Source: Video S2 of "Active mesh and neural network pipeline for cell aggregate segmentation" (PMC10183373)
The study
The authors build a pipeline combining a 3D neural network with deformable surface meshes to segment and track cells in small 3D aggregates, and test it on cultured mouse mammary gland organoids and mouse embryonic stem cells.

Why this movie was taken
It displays the segmentation of one of six mammary gland organoids, grown in Matrigel from healthy mouse mammary gland. It is a computer rendering, not raw fluorescence. Solid volumes are nucleus meshes (from the SiR-DNA dye); transparent wireframes are cell membrane meshes (from membrane tdTomato). Nucleus meshes were manually corrected; membrane meshes were generated automatically from them. The paper does not explain the colours, which appear to distinguish individual cells. Single 3D view, with motion of the organoid's centroid removed but its rotation not removed. Imaged by dual-view oblique plane light-sheet microscopy every 11 min for about 24 h. No clock or scale bar is visible in the frames supplied; a nucleus is about 8 µm across.

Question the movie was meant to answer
How do the positions, shapes and number of the segmented nuclei and cells in this organoid behave over the imaging period?

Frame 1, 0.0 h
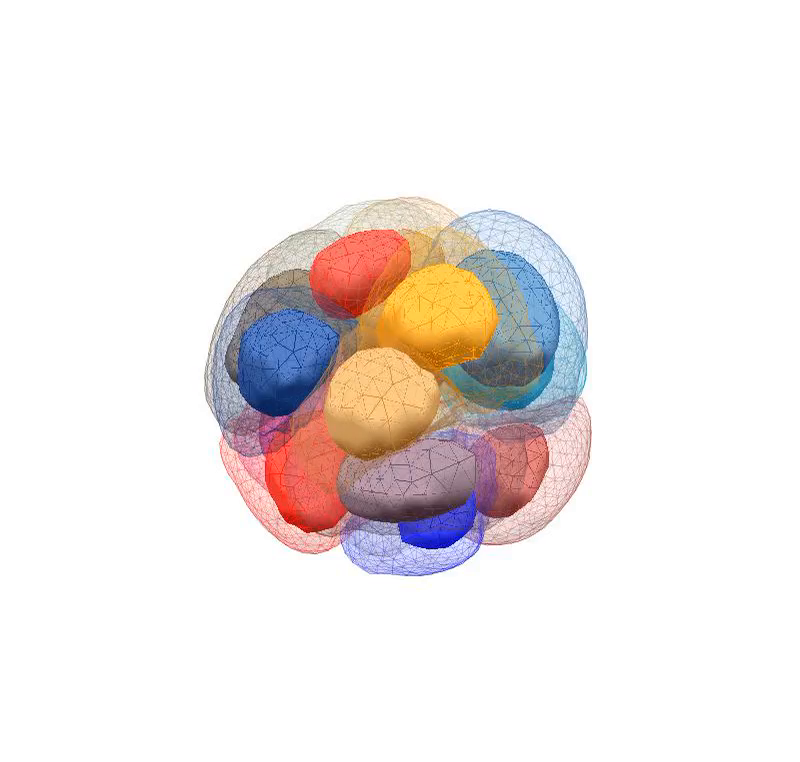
This is a young mammary epithelial organoid, a ball of cells built from mouse gland tissue and embedded in Matrigel. In such cultures, E-cadherin junctions hold the cells together, cortical actomyosin shapes them, and integrins grip the laminin-rich matrix outside. That matrix contact helps orient apical-basal polarity, and these organoids can proliferate, rotate as a whole and eventually open a lumen. The SiR-DNA nuclei and tdTomato membranes, shown here as segmented surfaces, let each cell be followed for a day, so we can ask whether the cells divide, exchange neighbours or move as a unit. Rotation has been left in, so collective turning should be visible.

At the start, the organoid is a compact, roughly spherical cluster a little over three nuclear diameters wide, perhaps 25–30 µm. I can make out about a dozen nuclei, with others possibly hidden. Neighbouring membranes press closely together, while outer cells bulge toward the matrix, as expected when adhesion and cortical tension balance. Most nuclei are smooth and rounded or ovoid, consistent with interphase; one near the centre of the view is strikingly elongated, probably from crowding or early mitotic change, though shape alone cannot decide. No lumen is evident, but the overlapping cells could conceal a small one.

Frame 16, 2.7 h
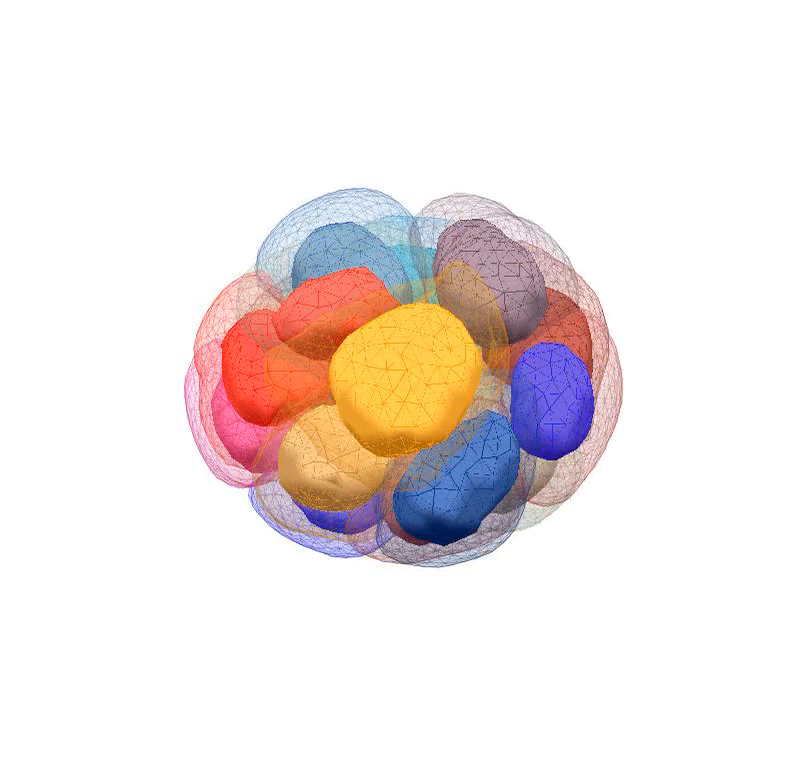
The organoid is now turning as a whole. Over 2.7 h, several peripheral cells travel the same way round the cluster, roughly a quarter turn or a little more. The cell with the elongated nucleus goes from the lower edge to the upper side, and the large cell beside it moves ahead in the same direction. In other mammary acini, such rotation comes from actomyosin-driven crawling against the matrix, with E-cadherin coupling the cells; that is probably the case here.

The turning is not perfectly rigid. One flank cell, moving mostly after 0.9 h, passes between two neighbours near the facing side and ends beyond them. Its nucleus is bent partway through and straighter afterwards, suggesting squeezing and some neighbour slippage, though tilt and depth could exaggerate both.

The elongated nucleus looked ovoid within 0.4 h and remained single, so crowding or viewing angle now seems likelier than mitosis. I see no clear division; newly visible nuclei probably rotated into view. The broader outline may likewise reflect orientation rather than growth.

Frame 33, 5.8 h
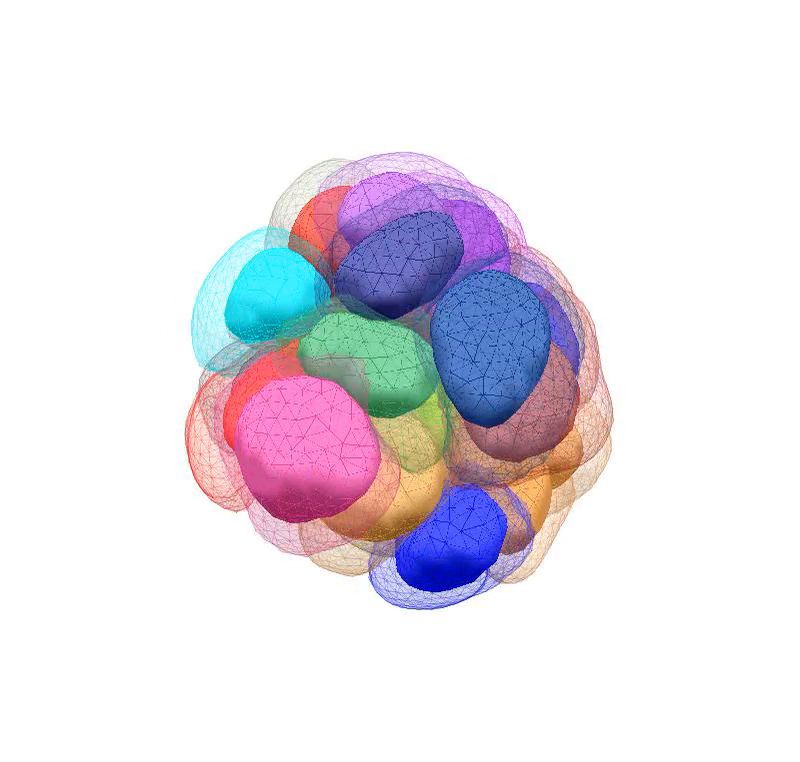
The organoid now divides a cell on its facing side while it goes on turning. The large front nucleus lengthens by 4.4 h, becomes a dumbbell at 4.9 h with each lobe in its own membrane bulge, and by 5.1 h is replaced by two newly labelled nuclei, one where each lobe lay. This is what chromatin separating into two daughters should look like, and both nuclei persist to 5.8 h, so a relabelled track is unlikely. The sisters lie side by side near the surface, so the spindle probably ran roughly along it. On the upper shoulder, a wide membrane around one small nucleus is likewise replaced by two newly labelled neighbours at 4.5 h, a second probable division, although cells in front partly hide it.

Turning carries one cell from a flank to the front, while another slips from the front toward the far edge and is partly covered. Other cells move differently, so the rotation axis has probably tilted and neighbours are shifting too.

A pinched nucleus does not always mean mitosis. The large nucleus beside the dividing cell stretches around 4.7 h, has a waist at 5.3 h and is a single smooth ovoid by 5.8 h under one label, which suggests temporary squeezing. More nuclei are visible, partly because turning exposes hidden ones, but some are now new.

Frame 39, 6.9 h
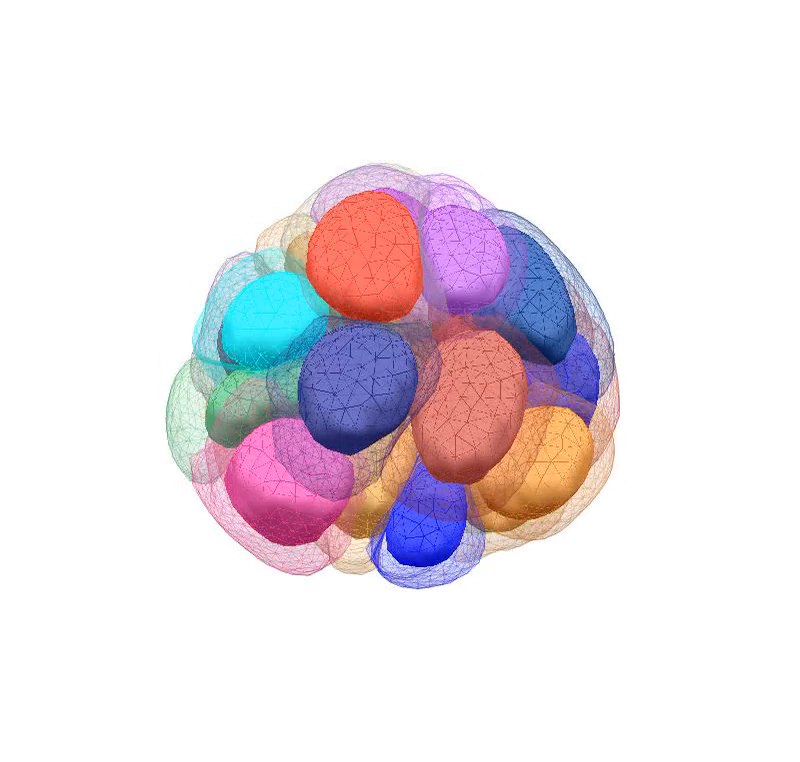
The organoid is now rearranging as well as turning: four cells on its facing side appear to swap neighbours. At 5.8 h, the nucleus at the centre of this face lies against the large nucleus beside it. Between 6.0 and 6.4 h these two part, one toward the near flank and the other toward the opposite shoulder. A cell from above and another from the side move into the gap, and their nuclei lie side by side by 6.5 h. Cells rolling in from the top add to the turning, but two lower cells barely shift, so rigid rotation cannot explain it all.

In other epithelia, such exchanges occur as actomyosin shortens one junction and E-cadherin contacts form anew; that is probably happening here, although overlapping membranes hide the actual contacts. The departing central nucleus bends at 6.0 h, consistent with squeezing. I see no division, so this face changes by rearrangement, not new cells.

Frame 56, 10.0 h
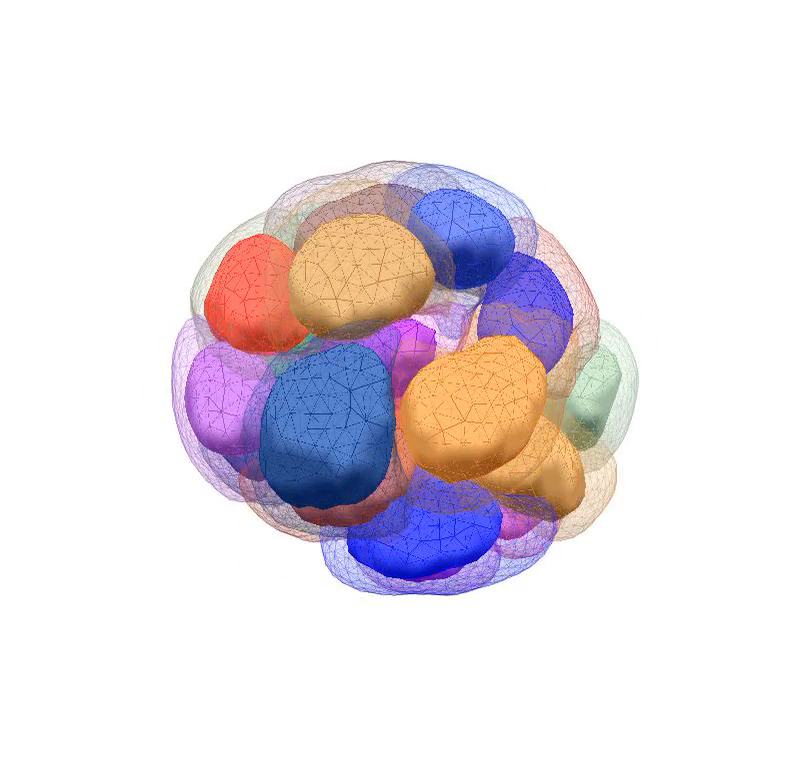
The organoid keeps turning, with its epithelial cells still coupled. The outer cell that began on one flank crosses the whole facing side in about 3 h, and the two cells ahead of it lead the same way, remaining neighbours. Cells at the leading edge pass out of view, while others emerge behind. The cell at the lower pole hardly travels after 7.5 h, as expected if it lies near the rotation axis.

Behind the crossing cell, on its starting flank, another cell probably divides. Its membrane bulges outward around one nucleus at 7.5 h, and at 7.6 h two newly labelled cells share its place. Mitotic rounding followed by the birth of daughters would fit, but cells in front hide most of it.

Coupling is not rigid. The crossing cell closes on the one below it and covers much of its nucleus by 10.0 h, so cells probably slide past each other in depth. Its nucleus is long in the direction of the lower pole at 8.9 h, lies crosswise at 9.5 h, then becomes blockier but stays single, so squeezing or tumbling would fit.

At 10.0 h the front nuclei surround a sparse gap exposing a deeper nucleus. This could be an early lumen, but a transient separation or missing membrane mesh is equally possible.

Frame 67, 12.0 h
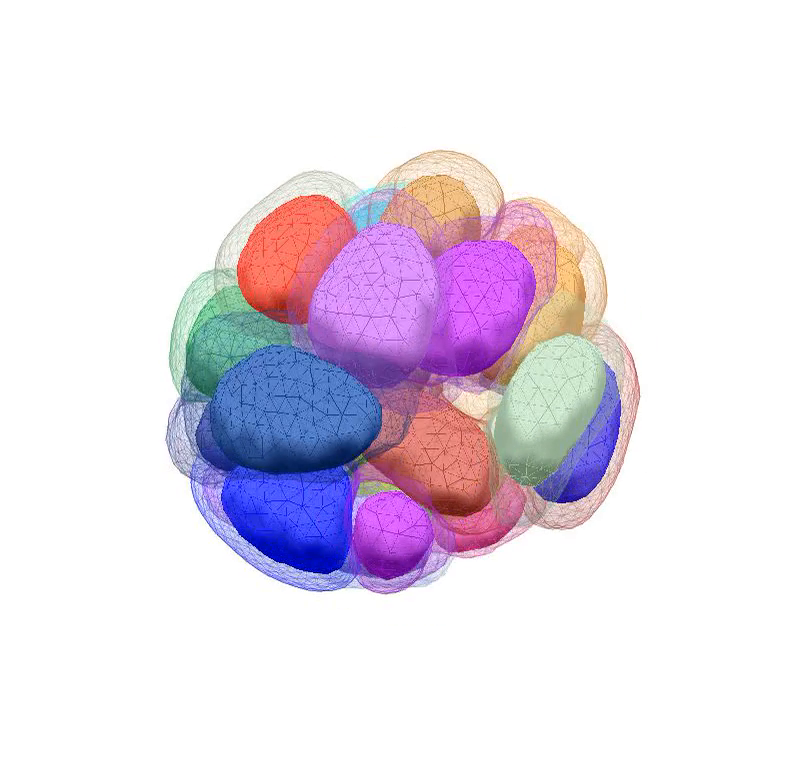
The organoid's cells are intercalating as the cluster turns, and the gap seen at 10.0 h fills. The deeper nucleus visible through it comes forward between 10.0 and 10.7 h, so that opening was more likely a transient separation than a stable lumen.

The large front cell then gives way to a neighbour. Its nucleus lengthens, becomes pear-shaped by 10.7 h with its narrow end wedged between the flank nucleus and the newly exposed one, then shortens as it retreats toward the lower flank. The flank cell moves into that place between 10.9 and 11.3 h; its nucleus is narrow at 11.6 h and broader by 12.0 h. These reversible shapes suggest nuclei deforming as cells squeeze past, probably through actomyosin contraction and E-cadherin remodelling, although tilt contributes.

One upper cell rolls over the top, while the adjacent nucleus barely travels, so motion remains non-rigid. No division is evident; newly visible nuclei can be explained by turning.

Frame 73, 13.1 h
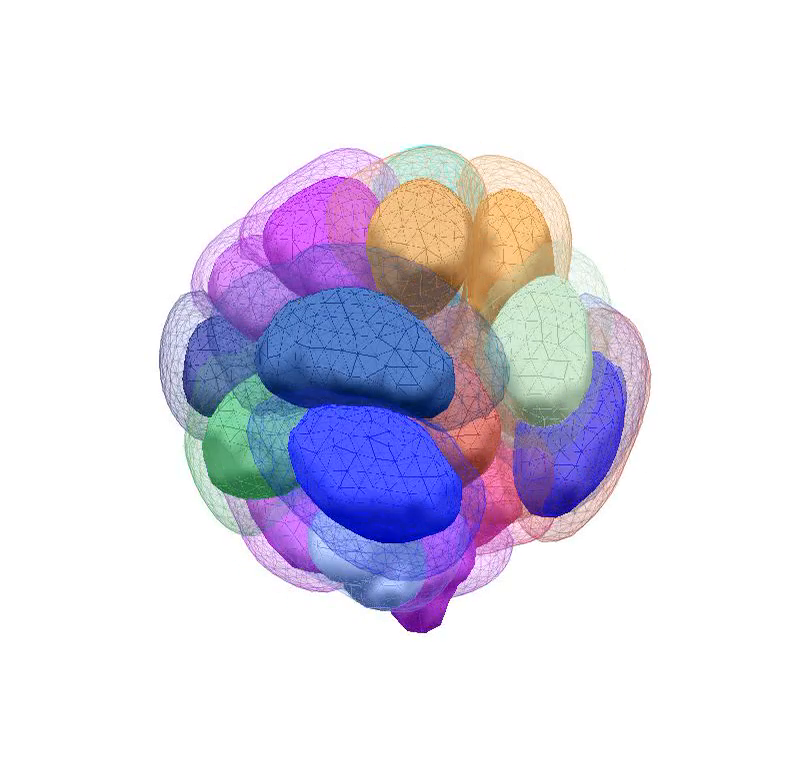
The organoid's cells now stream past one another in a swirl across the facing side. Upper cells travel toward one flank, and the nucleus beside them passes out of view by 12.9 h. The large mid-face cell and the one below it move the opposite way, partly covering a central nucleus, while a cell on the opposite flank rises. This suggests that the rotation axis has swung toward the viewer. The other flank does not follow neatly, so local sliding continues.

The mid-face nucleus lengthens from 12.2 h and becomes bean-shaped by 12.4 h, its hollow facing the neighbouring nucleus. Probably the two cells are being pressed together, with actomyosin tension and crowding bending a compliant nucleus. It stays single, so I see no division.

At the lower pole, two nuclei lie partly outside any membrane mesh at 12.9 h, and one is sharply tapered by 13.1 h. Missing or misfitted membranes are likelier than extrusion, though that tapered nucleus could be genuinely deformed.

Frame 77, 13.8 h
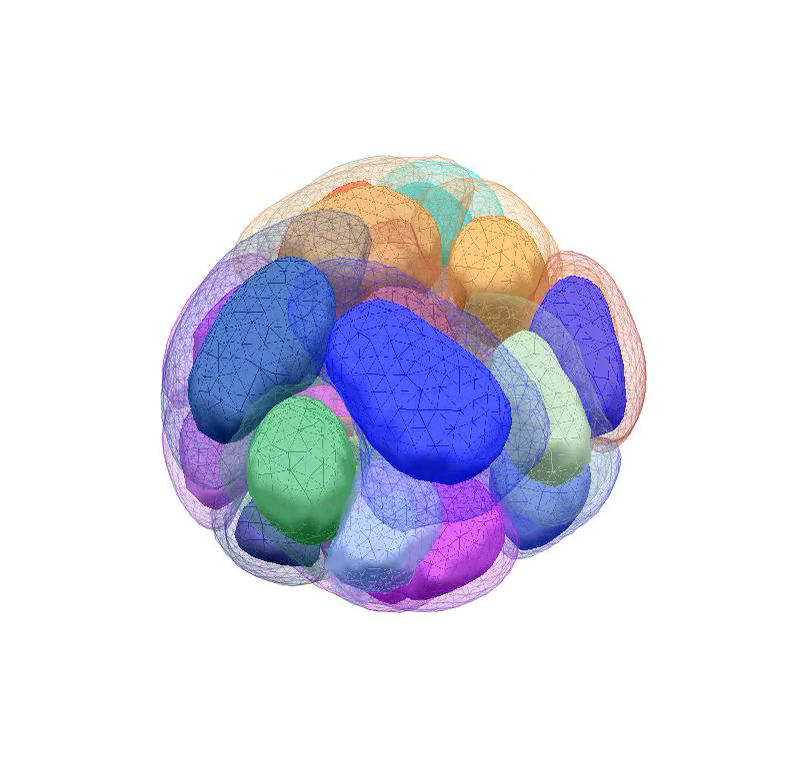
The organoid's outer cells continue to swirl around an axis pointing roughly at the viewer. The bean-nucleus cell sweeps onto one flank, two cells below it travel toward the lower pole, and the outermost cell on the opposite flank climbs. Coupling stays loose: the cell just inside that climbing one moves the other way, and its nucleus looks narrower as the large cell from below pushes up into mid-face and partly overlaps it. Actomyosin-driven crawling with E-cadherin junctions slipping or remodelling would probably allow this shear.

The bent nucleus keeps its hollow until 13.5 h, with the large neighbour's nucleus against it, then looks ovoid once the two are side by side. That supports reversible squeezing of a compliant nucleus, although turning may hide the hollow.

At the lower pole, what appears to be the tapered nucleus is rounded and inside a membrane by 13.3 h, which argues against extrusion and favours a brief segmentation error. A nucleus emerging on the lower flank probably rotated in; I see no division.

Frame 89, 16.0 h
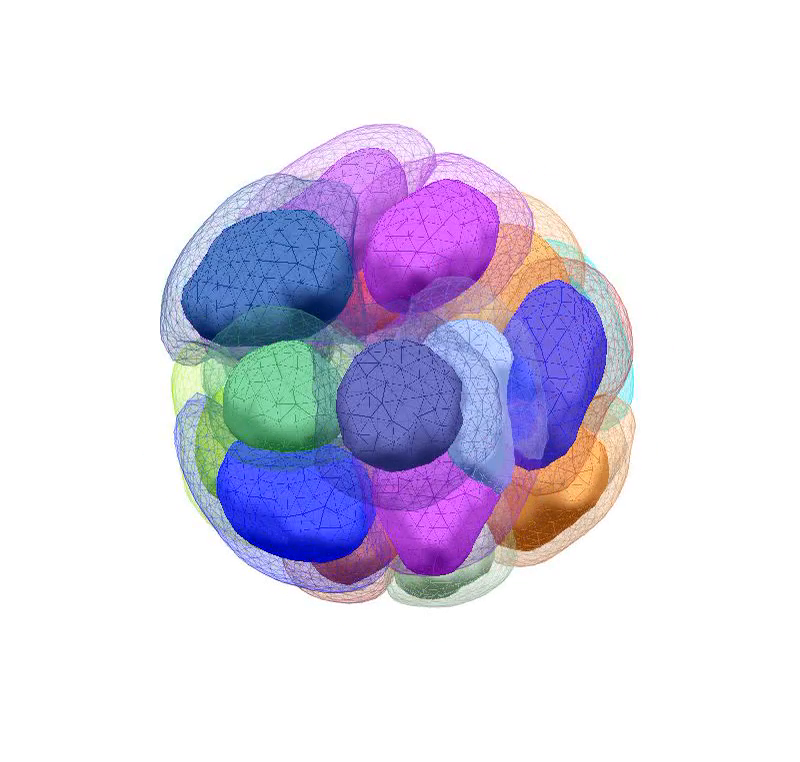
The organoid's outer cells appear to reverse their swirl. Until 13.8 h one flank climbed while the other descended; between 14.2 and 15.3 h the descending side rises, upper cells pass over the top, and the large mid-face cell drops to the lower pole, then moves on round it. In other epithelial clusters, such turns reflect repolarisation of the crawling machinery, but a tilting axis could contribute here.

Rigid turning cannot explain the exchange at mid-face. A cell rises from the lower pole into the departing cell's place, its nucleus lengthening alongside its neighbours by 14.5 h, then moves toward a flank as another cell slides in from the opposite side. By 16.0 h the displaced nucleus looks thin and curved around the newcomer's rounded one, probably squeezed between it and the flank cell, which has barely travelled, though overlap hides part of its outline. E-cadherin contacts presumably remodel during this sliding. The tracked nuclei stay single, and newly visible ones probably rotated in.

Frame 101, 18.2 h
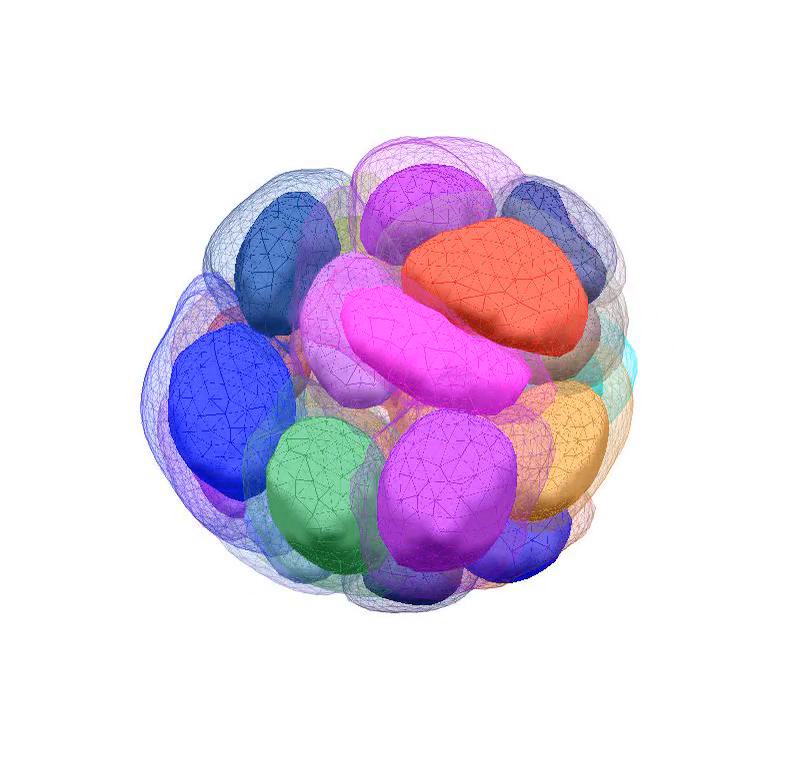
The organoid's rotation axis has tilted again: the swirl gives way to a roll that carries cells down the facing side from the upper pole toward the lower. Three cells come over the top from 17.1 h onward, while the mid-face newcomer and the far-flank cell move down to the lower pole. Two cells on the near flank barely travel, probably because they lie close to the new axis.

The nucleus that was thin and curved at 16.0 h is broadly ovoid by 16.7 h, once the newcomer slides off it. That fits release from squeezing, though uncovering contributes. A neighbour then slides over it; its own nucleus is long and slightly bent at 17.5 h, wedged between cells on either side, and broader by 17.8 h. Actomyosin-driven sliding over compliant nuclei would explain both.

At 17.8 h a gap opens between the front nuclei, but by 18.2 h an incoming cell covers much of it, its nucleus elongated against its neighbour. This looks like another transient separation rather than a lumen. I see no division.

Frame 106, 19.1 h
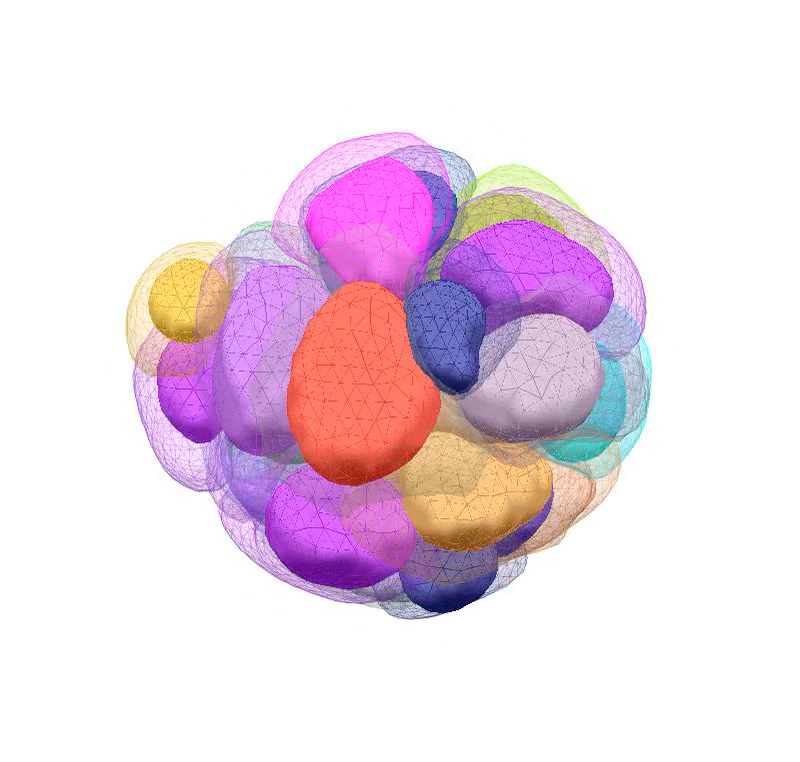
The organoid now divides a cell on its near flank. The cell's nucleus becomes compact by 18.4 h inside a large, rounded membrane, is flattened to a bar at 18.7 h and looks broad again at 18.9 h. By 19.1 h it is gone, and two nuclei lie next to each other at the organoid's edge in its place, each inside its own smaller membrane. Mitotic rounding, chromosomes on a metaphase plate that turns from edge-on toward face-on, and the birth of two daughters would explain this sequence, although the plate is inferred from nuclear shape alone. The small round nucleus is clearly new. The one below it is probably its sister, but another nucleus showed faintly behind the mother, so its identity is less certain.

Meanwhile, the roll gains a swirl: the cell that had covered the gap climbs toward the upper pole, its neighbour drops into mid-face, and lower cells shift toward the near flank. The climbing nucleus loses its elongation by 18.4 h, probably partly through release from its neighbour. A small nucleus from the far flank moves inward and becomes tapered between two larger ones by 19.1 h, suggesting that intercalation squeezes it.

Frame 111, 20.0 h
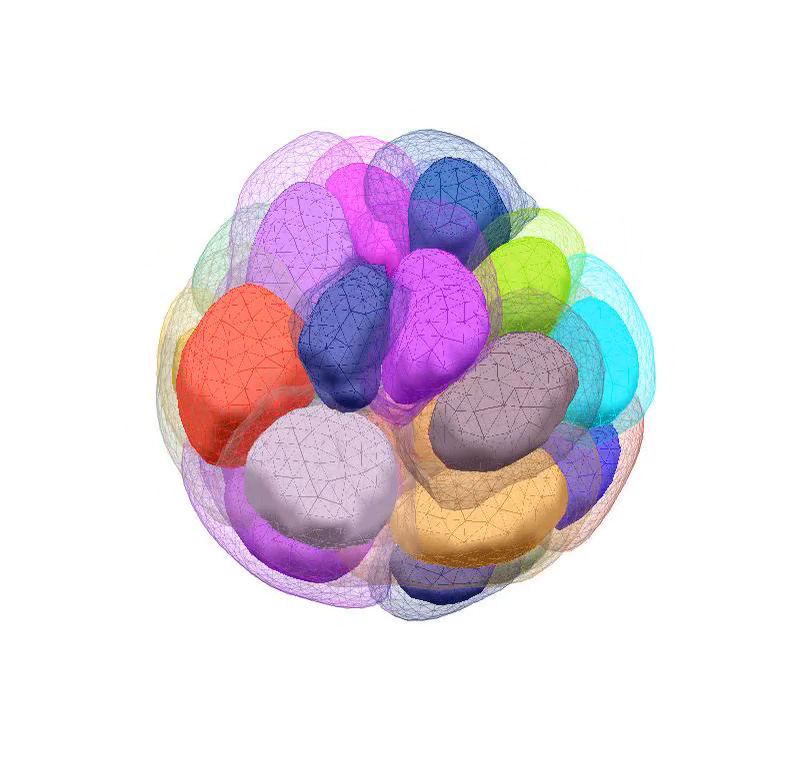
The organoid is now turning mainly from the far flank toward the near one. The large mid-face cell is carried onto the near flank, its successor crosses the face toward the lower near side, and another cell emerges from the far flank behind them. The lower-pole cells barely travel, so the rotation axis probably runs near them.

Coupling remains loose. The successor cell outpaces the small, tapered nucleus beside it and ends below it. That small nucleus rounds by 19.3 h, becomes irregular by 19.8 h, then lies elongated against an incoming neighbour, whose own nucleus narrows. At 19.8 h the neighbour's membrane also tapers into the space between adjacent nuclei, suggesting that it is wedging in, probably through actomyosin-driven junction remodelling. Changing tilt contributes to these shapes.

The two probable daughters from 19.1 h stay next to each other in separate membranes at 19.3–19.5 h, the lower one looking longer, before turning carries them mostly behind the near flank. Their persistence supports a division rather than a brief track swap.

